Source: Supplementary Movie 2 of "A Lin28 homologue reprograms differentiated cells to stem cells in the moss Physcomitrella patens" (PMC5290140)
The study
The authors cut leaves from moss gametophores (leafy shoots), culture them without added hormones, and film the leaf cells to study how differentiated cells change to stem cells. They ask what the cold-shock domain protein PpCSP1 has to do with this.

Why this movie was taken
It follows PpCSP1 protein in one excised leaf of the nPpCSP1-Citrine-3'UTR #1 line. The yellow fluorescent protein Citrine is fused to PpCSP1 at its own gene, with the native 3'-UTR kept; there is no mutation or drug treatment. Left panel: bright field (BF). Right panel: Citrine fluorescence in pseudo-colour, apparently dark blue for low through light blue and green to yellow/red for high (no colour key in the frames seen). Fluorescence microscope, x10 objective, images every 20 min. The printed clock runs from 00:00:00 to 72:00:00 (h:min:s) after cutting. Scale bar 50 µm. The cut edge is at upper left at the start.

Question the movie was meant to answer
Where is PpCSP1-Citrine in the cells of a cut leaf, and do its level and its position within cells change over time?

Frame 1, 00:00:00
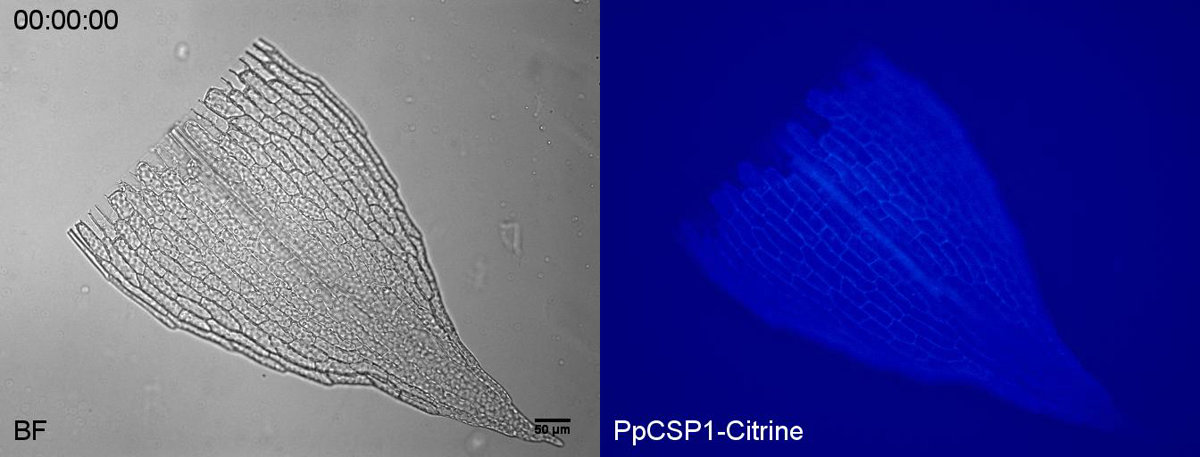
This detached moss leaf is mostly a single layer of differentiated, non-dividing cells joined by shared walls, with a thicker midrib through the middle and elongated cells along the margin; the tapering end is probably the leaf tip. In an intact shoot, leaf cells keep this fate. In earlier work on Physcomitrella, cutting made cells facing the wound re-enter the cell cycle and become chloronema apical cells, tip-growing stem cells that build filaments, without added hormone. Cold-shock domain proteins generally bind RNA or DNA, so PpCSP1 could influence which transcripts are kept or translated during that switch. The fusion sits at the native gene with its own 3'-UTR, so Citrine should report protein abundance under near-normal control.

At time zero the cells still look like leaf cells. The blade has torn across, leaving a ragged row of open or broken walls backed by intact cells, and no cell protrudes or has visibly divided. PpCSP1-Citrine is low throughout, with no rise beside the wound and no distinct nuclear signal. The faint signal along cell borders and midrib could be thin cytoplasm pressed outward by the vacuole, but wall autofluorescence or overlapping midrib layers could contribute, so this is best treated as the baseline.

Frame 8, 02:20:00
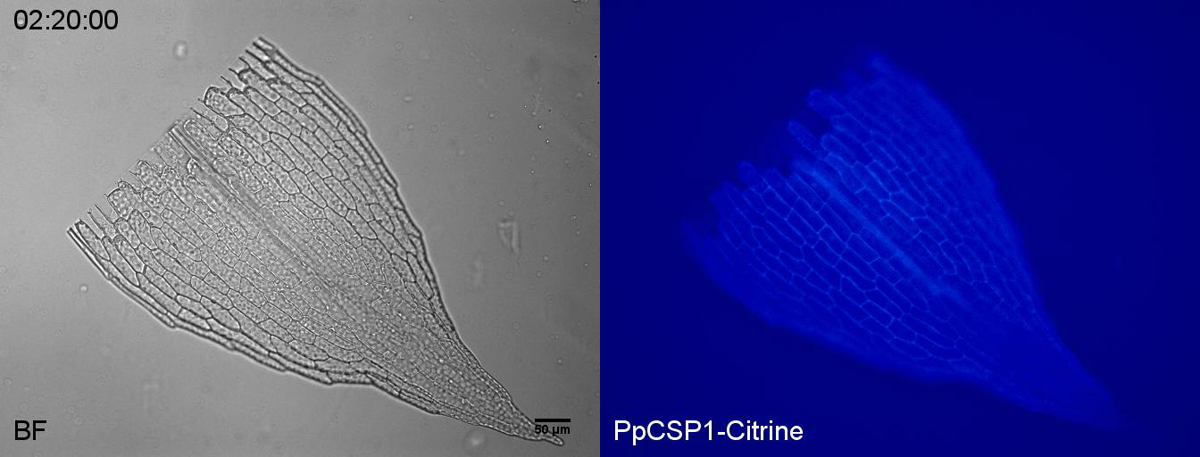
In the first 2 h 20 min after cutting, the leaf cells keep their differentiated form, but PpCSP1-Citrine may be starting to creep up. The signal is slightly stronger by the end, mainly along cell borders and in the cut-side half of the blade, including some intact cells lining the wound. The gain is small and spread over many cells, and the cell outlines also sharpen in bright field, so a focus change could explain part of it. If real, it would fit early accumulation of the protein in the thin peripheral cytoplasm, from new synthesis or slower turnover; no distinct nuclear signal appears.

The wound-facing cells neither bulge nor divide, and the emptied walls of the torn cells stay in place. Chloroplasts look less coarse in many cells, perhaps because they have shifted position, though focus could do the same. Any molecular response to wounding is therefore running ahead of visible reprogramming.

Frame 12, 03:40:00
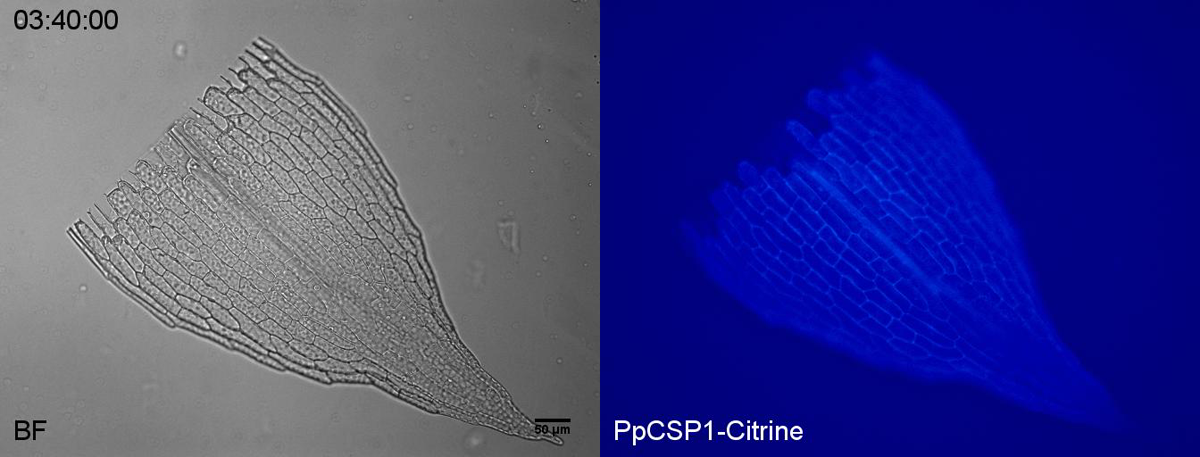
The leaf is still in the lag between wounding and any visible change of fate, but PpCSP1-Citrine is now starting to rise in a wound-facing cell. Between 02:20 and 03:40 the isolated cell beside the midrib, which stands free because its side neighbours were torn open, gains roughly a quarter and is about 40% above its level at cutting. A few edge cells toward one margin gain 5-10%, while blade cells away from the cut stay flat. A general change of focus or illumination should have moved the blade as well, although a cell standing free of the blade could shift in focus on its own, so one cell is only a first sign. The signal fills that cell's body, with no distinct nuclear spot.

The intact cells facing the wound keep their shape and their chloroplasts, with no new cross-wall or tip bulge, so they appear to have survived the cut beside the emptied walls. If the rise is real, it begins in the most exposed cell and not across the whole leaf, and it does not yet show which cells will become stem cells.

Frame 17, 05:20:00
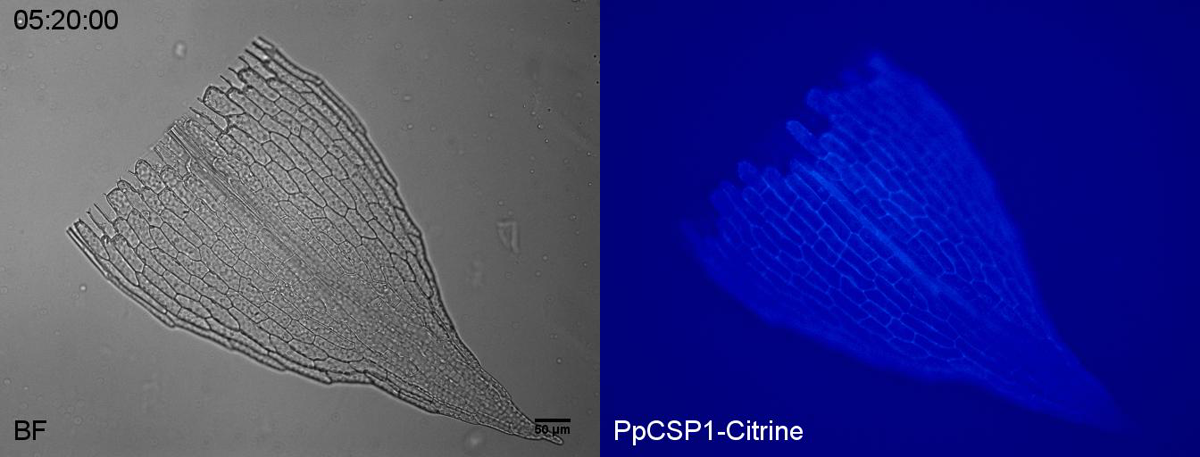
The leaf cells still hold their differentiated form, but PpCSP1-Citrine now clearly favours the wound. From 03:40 to 05:20 several intact edge cells, beside the midrib and toward one margin, gain about a fifth, while the rest of the blade changes by only a few per cent. The isolated cell beside the midrib is now roughly 60% above its level at cutting. The amounts are small, but the difference between edge and blade makes a shared focus drift an unlikely cause. Cells that lost a neighbour are probably making or retaining more PpCSP1 than cells still enclosed by living ones, perhaps in response to lost contact or released wound signals. No nuclear spot stands out.

The same edge cells show clearer, rounded free ends, which could simply be turgor pushing on a wall no longer backed by a neighbour. None has started tip growth or laid down a new cross-wall, so the rise in PpCSP1 here precedes visible reprogramming.

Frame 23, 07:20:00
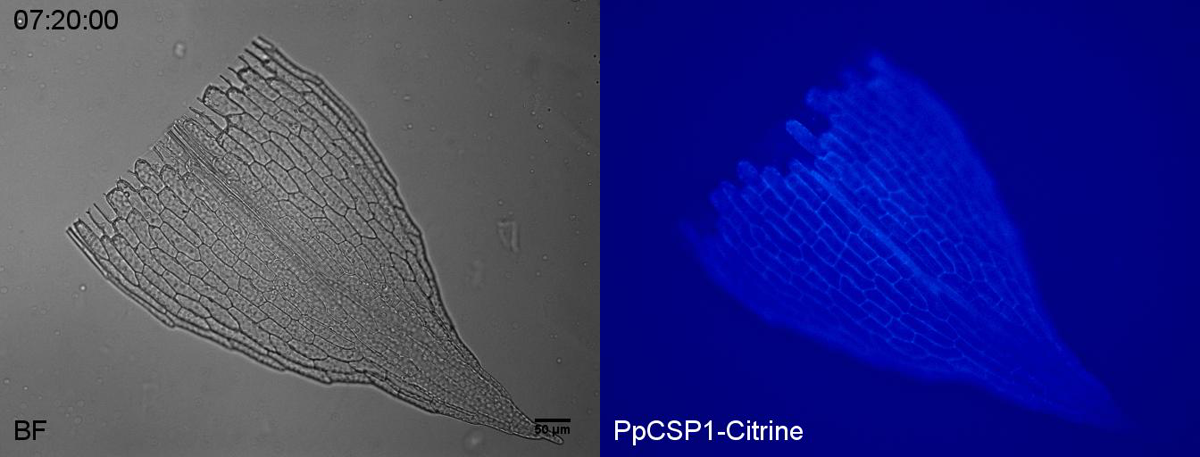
PpCSP1-Citrine keeps rising preferentially in cells that border the wound, and more of them now join in. Between 05:20 and 07:20 several intact edge cells become gradually brighter, most clearly the isolated one beside the midrib, now about twice its level at cutting, and a few on the other side of it, while cells deeper in the blade stay near baseline. Focus drift explains this poorly, because it should also have altered neighbouring cells, although wound-induced autofluorescence remains possible. The gain is still modest and uneven along the edge.

The signal fills the bodies of these cells, as expected for a protein in cytoplasm spread around the vacuole, and no nuclear spot stands out. Losing a neighbour probably leads these cells to make more PpCSP1 or to stabilise its mRNA or protein; the reporter cannot separate those routes. The same cells keep their shape and chloroplasts, with no new cross-wall or tip growth, so the rise comes before any visible change of fate and does not yet show which cells will become stem cells.

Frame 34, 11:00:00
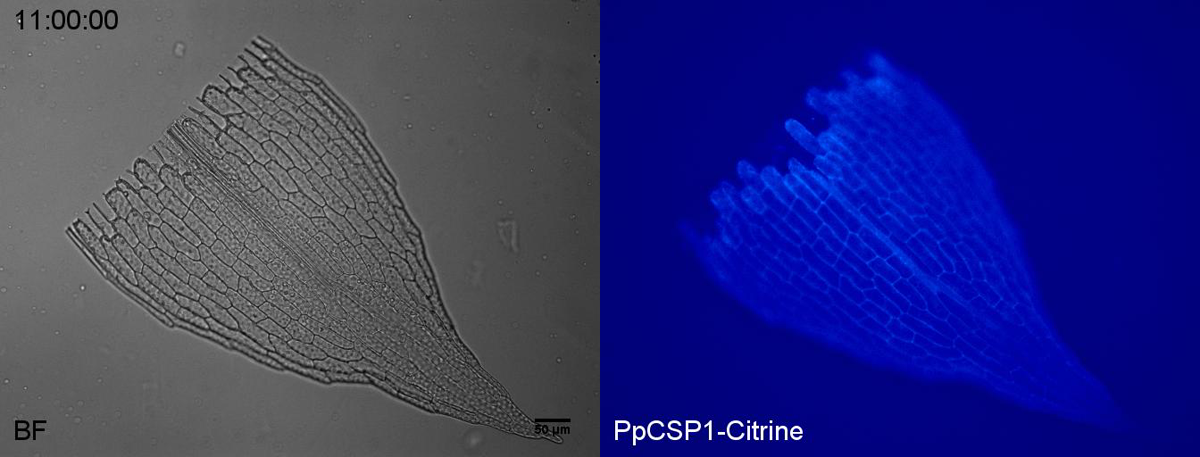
PpCSP1 keeps accumulating at the wound, and the response now spans most of the cut edge instead of a few cells. Between 07:20 and 11:00 the Citrine signal climbs gradually in intact edge cells on both sides of the midrib, and toward one margin as well. It is strongest in and around the cut end of the midrib, where cells just behind the edge also brighten. Deeper cells change much less, giving a shallow gradient away from the cut. The emptied walls of torn cells stay dark, so the gain belongs to living cells and is not simply stained or autofluorescent wound debris.

This slow, steady climb fits continuing synthesis or reduced turnover of the protein or its mRNA. The gradient could mean that a wound signal spreads a short way inward, although overlapping midrib layers would also add brightness there. The signal remains spread through the cell bodies, somewhat patchily, without a clear nuclear focus. Edge cells show no new cross-wall or tip growth, so PpCSP1 so far marks a broad wound response and not yet a chosen few stem cells.

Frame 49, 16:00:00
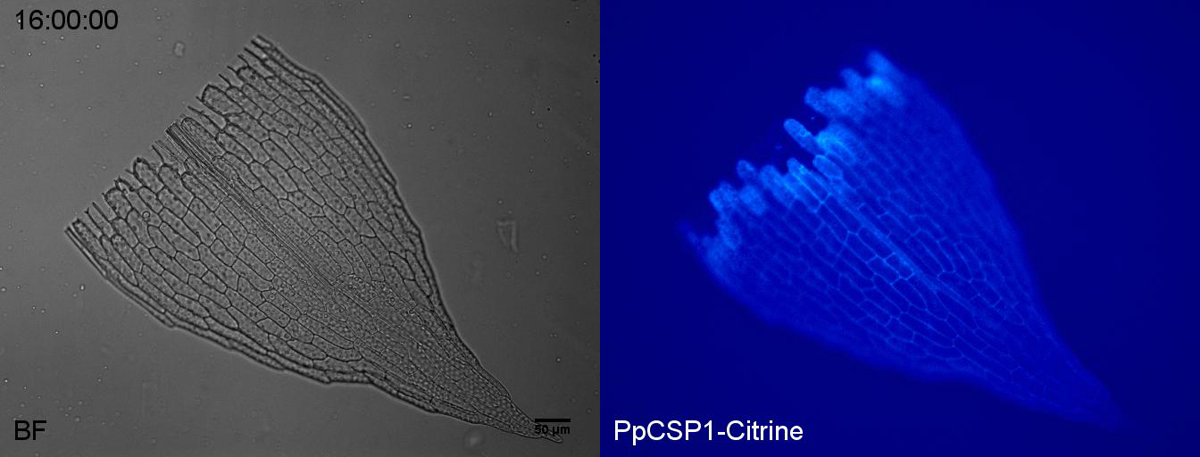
PpCSP1 continues to build up in the living cells that face the cut, and the response is becoming more sharply confined to them. From 11:00 to 16:00 Citrine climbs steadily along nearly the whole edge, most strongly around the cut end of the midrib and near one margin, while most blade cells a row or two inward stay low. The earlier shallow gradient is turning into something closer to a step, so the trigger probably acts mainly on cells that lost a neighbour, with limited spread inward.

The isolated cell beside the midrib, among the brightest early on, has been matched or overtaken by others, so an early lead does not predict a lasting one. Signal fills the edge cells with a mottled texture, probably cytoplasm threaded between chloroplasts and vacuole; a nuclear pool cannot be resolved. No edge cell shows tip growth or a clear new cross-wall, so accumulation still precedes visible reprogramming.

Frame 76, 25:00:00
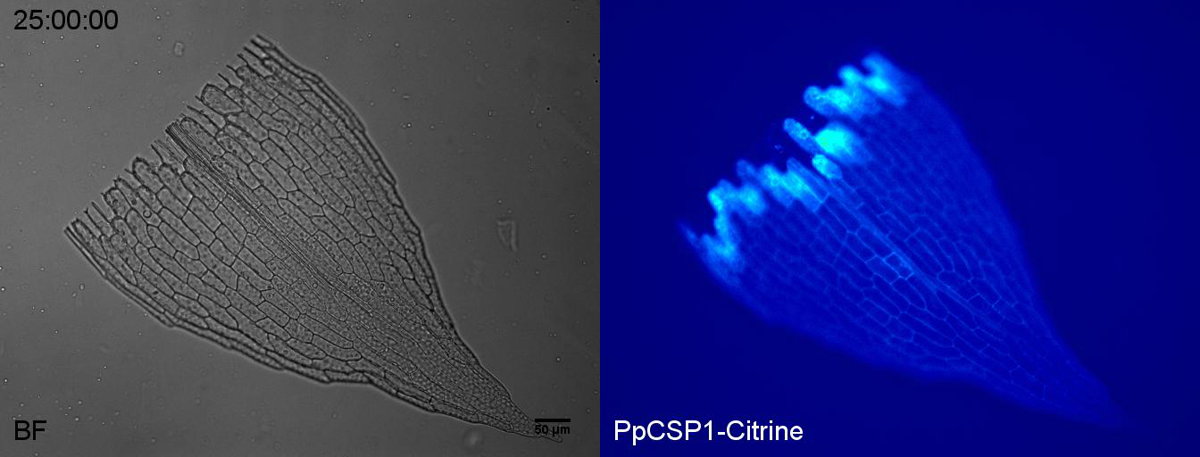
PpCSP1 accumulation in most wound-facing cells keeps climbing through the first day and is now tightly restricted to them. From 16:00 to 25:00 Citrine rises about 1.6- to 2.3-fold in most living edge cells, while cells a row or two inward gain no more than about a tenth. A leaf-wide rise or an illumination change would not sharpen that boundary, so the cells probably respond individually to losing a neighbour, sustaining synthesis or slowing turnover of the mRNA or protein.

Edge cells are also diverging. Those flanking the cut end of the midrib and a few toward each margin pull ahead, though cell overlap and blur may exaggerate this. Others have reached a plateau: the isolated cell beside the midrib, the first to rise, levels off after about 22:00, and a dimmer free-standing cell across the midrib stops gaining before 20:00. Signal becomes uneven inside some cells, including small bright-rimmed spots in the isolated cell and a brighter wound-facing end in one beside the midrib. These probably reflect cytoplasm gathering around organelles, possibly the nucleus, but nuclear entry cannot be claimed. No tip growth or clear new cross-wall appears, so high PpCSP1 still precedes visible reprogramming.

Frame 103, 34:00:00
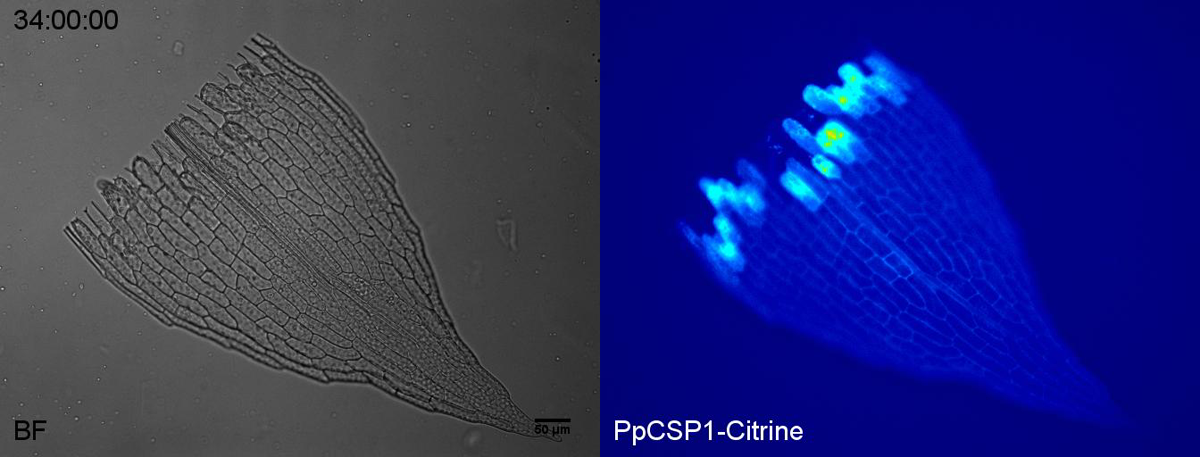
The wound-facing cells are no longer behaving alike: PpCSP1 keeps rising in some, levels off or falls in others, and stays low in the cells behind them. The strongest gains are beside the midrib and in a few cells toward each margin, while a free-standing edge cell nearer one margin dims by about a quarter. One bright cell near the midrib loses more than half of its Citrine between 28:00 and 29:20 and nearly all of it by 30:40, while its neighbours keep theirs. Its signal turns patchy and its contents clump at 28:20, and the walls are then left around a clear, nearly empty interior. This cell has almost certainly died or leaked, so breakdown of PpCSP1 alone is an unlikely cause.

Within the brightest cells, concentrated patches come and go over an hour or two. They could be cytoplasm gathering around a moving nucleus, or preparation for division, but focus could contribute and nuclear entry is not shown. Several bright edge cells also look coarser and darker inside, and from about 33:00 one near a margin bulges past its old free end, with PpCSP1 extending into the bulge. This is the first visible reprogramming, without a clear new cross-wall or growing filament.

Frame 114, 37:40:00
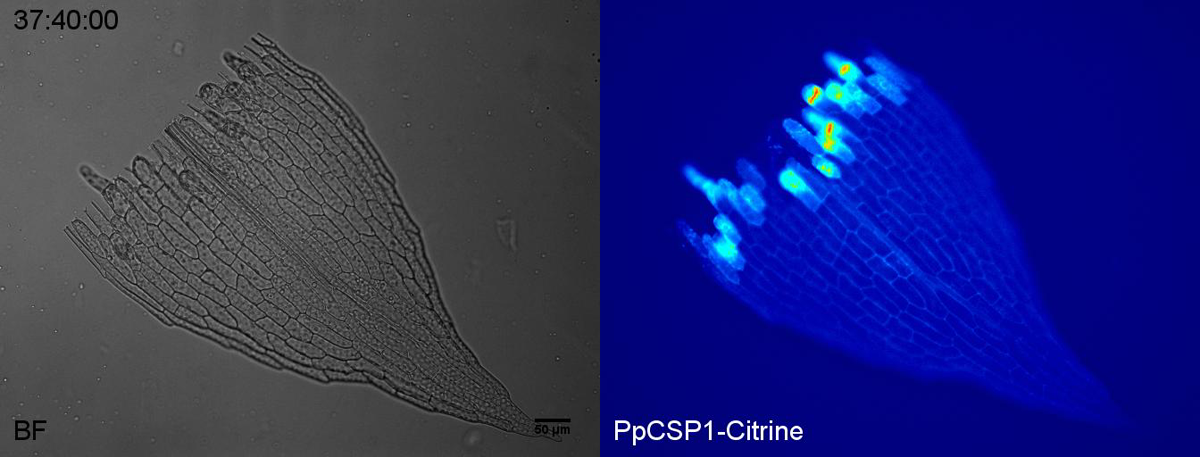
Reprogramming has become visible: at least three wound-facing cells now push out new tips, and two of them divide as they do so. The cell near one margin that had begun to bulge extends a narrow, finger-like end by roughly 30 µm, mostly before 36:00. A cell toward the other margin and one beside the midrib follow from about 35:00. This polarised outgrowth fits the start of tip growth, as expected of a future chloronema apical cell, though continued growth will be the test.

PpCSP1 then gathers within minutes in three cells. At 37:00 it forms round, intense spots in the second outgrowth and in the midrib-side one, each where the contents round up and look poor in chloroplasts. By 37:20 both spots have become bars across the cell, and by 37:40 they are thinning. A neighbouring edge cell runs one step later, with a spot at 37:20 and a sharp crosswise bar at 37:40. Spot then bar within 20 to 40 minutes is the order expected of a spindle followed by a phragmoplast, the cell-plate-building array, so PpCSP1 probably collects in the division apparatus. It could also simply follow crowded cytoplasm there, and no new wall is clear yet. The first outgrowth has no such focus and dims slightly as it lengthens, so growth does not require rising total PpCSP1.

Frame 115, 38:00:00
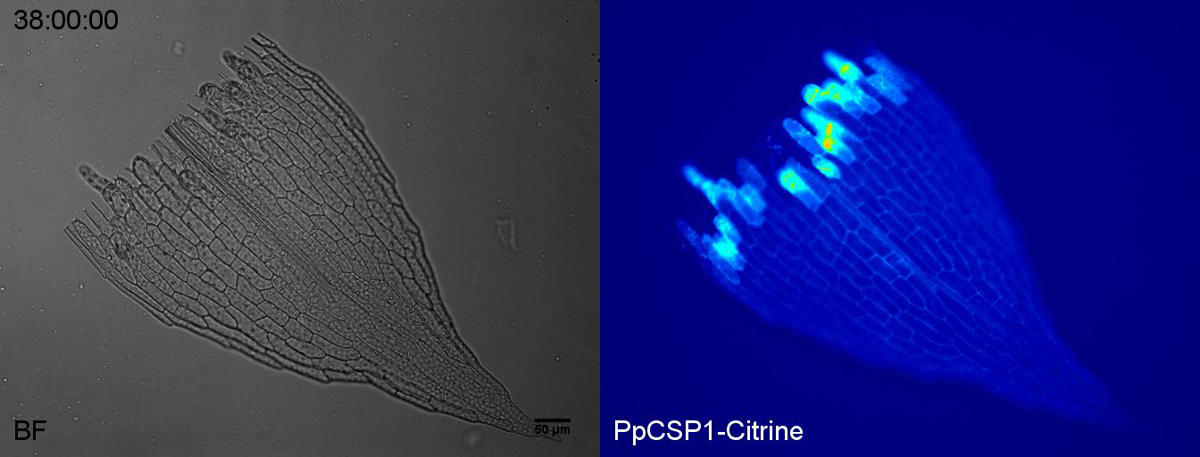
The division-like bands of PpCSP1 are narrowing and fading, as expected late in cytokinesis. In the edge cell that carried the intense crosswise bar at 37:40, only a thin, weaker line remains 20 minutes later, still running across the cell in the same place, with a few separate spots in the crowded cytoplasm behind it. The cell body stays bright. The protein has probably spread out as the phragmoplast disassembles, and the remaining line may mark the young cell plate or the thin cytoplasm on either side of it, though no new wall can be resolved in bright field. Such rapid local loss with high overall signal points to redistribution more than breakdown, although focus could contribute. The band beside the midrib persists but is narrower and less intense, and the spot in the second outgrowth has also shrunk, so these cells are dividing almost together.

Across the midrib, another bright edge cell gains a small PpCSP1 focus as its contents appear more compact toward the wound-facing end. It may be preparing to divide, but one frame cannot establish that. The first outgrowth barely lengthens, and cells behind the edge remain low.

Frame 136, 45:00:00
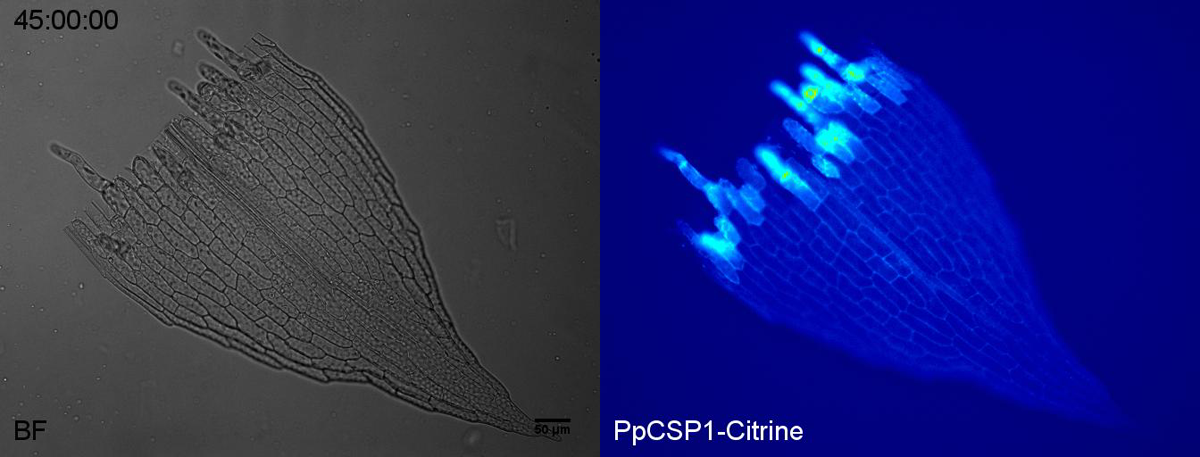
The wound-facing cells have moved into sustained tip growth with division, which strongly supports chloronema-like apical cell fate. The first outgrowth and the one toward the opposite margin each lengthen by roughly 50 µm in 7 h, slowly until about 40:00 and then at about 6-11 µm per hour. Further cells on both sides of the midrib now extend tips.

The first filament shows a division from start to finish. PpCSP1 flares in one place at 43:40, narrows to a crosswise band by 44:40 and remains as a thin line at 45:00, so a new cross-wall has probably separated an apical from a basal cell. The cell across the midrib does the same more slowly, with a focus at 41:20-41:40 that shrinks to a crosswise line at the foot of its new tip by 45:00. PpCSP1 also flares at 41:20 in a darkened edge cell near the first filament, fading by 42:40, and in a newer outgrowth at 44:00. Their staggered timing fits individual cells passing through division, although the nucleus is not marked. The midrib-side bar also thinned and dimmed but stayed visible past 40:20, so the lasting line probably marks the new partition, while the brief flare is the better candidate for spindle and phragmoplast.

Several weaker edge cells form no tip, and cells behind the edge stay low.

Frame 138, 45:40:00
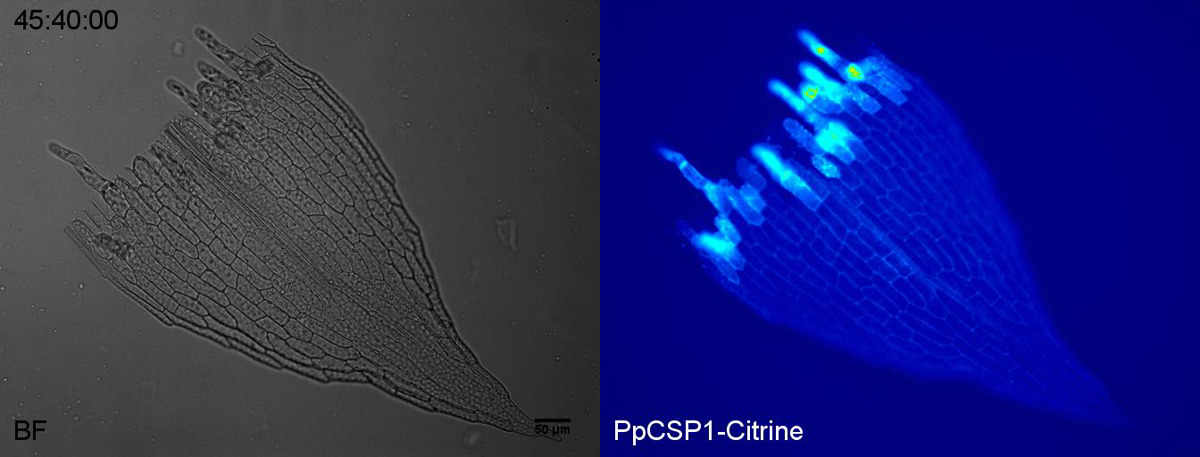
PpCSP1 briefly concentrates at two sites along the second outgrowth, the one toward the opposite margin from the first. A focus in its tip portion and another at its base both sharpen by 45:20, each drawn out along its cell. By 45:40 the tip focus has weakened and become compact, while the basal one has lost its intense core and become patchier but stays bright. The foci lie about 60 µm apart, on either side of the place where the crosswise bar formed at 37:20. They therefore probably belong to the tip cell and the basal cell made by that division, both now entering mitosis nearly together, with PpCSP1 gathered at each spindle or nucleus. Two daughter nuclei from a single division would not fit an earlier partition between them. The shift within 20 minutes favours redistribution over a change in total protein.

In a neighbouring edge cell, PpCSP1 holds a bright-rimmed patch with a dimmer centre throughout. That fits protein-rich cytoplasm around a nucleus or another organelle, and argues against strong nuclear enrichment there, though no nuclear marker confirms it. The line beside the midrib fades. Tips barely lengthen in these 40 minutes, and cells behind the edge remain low.

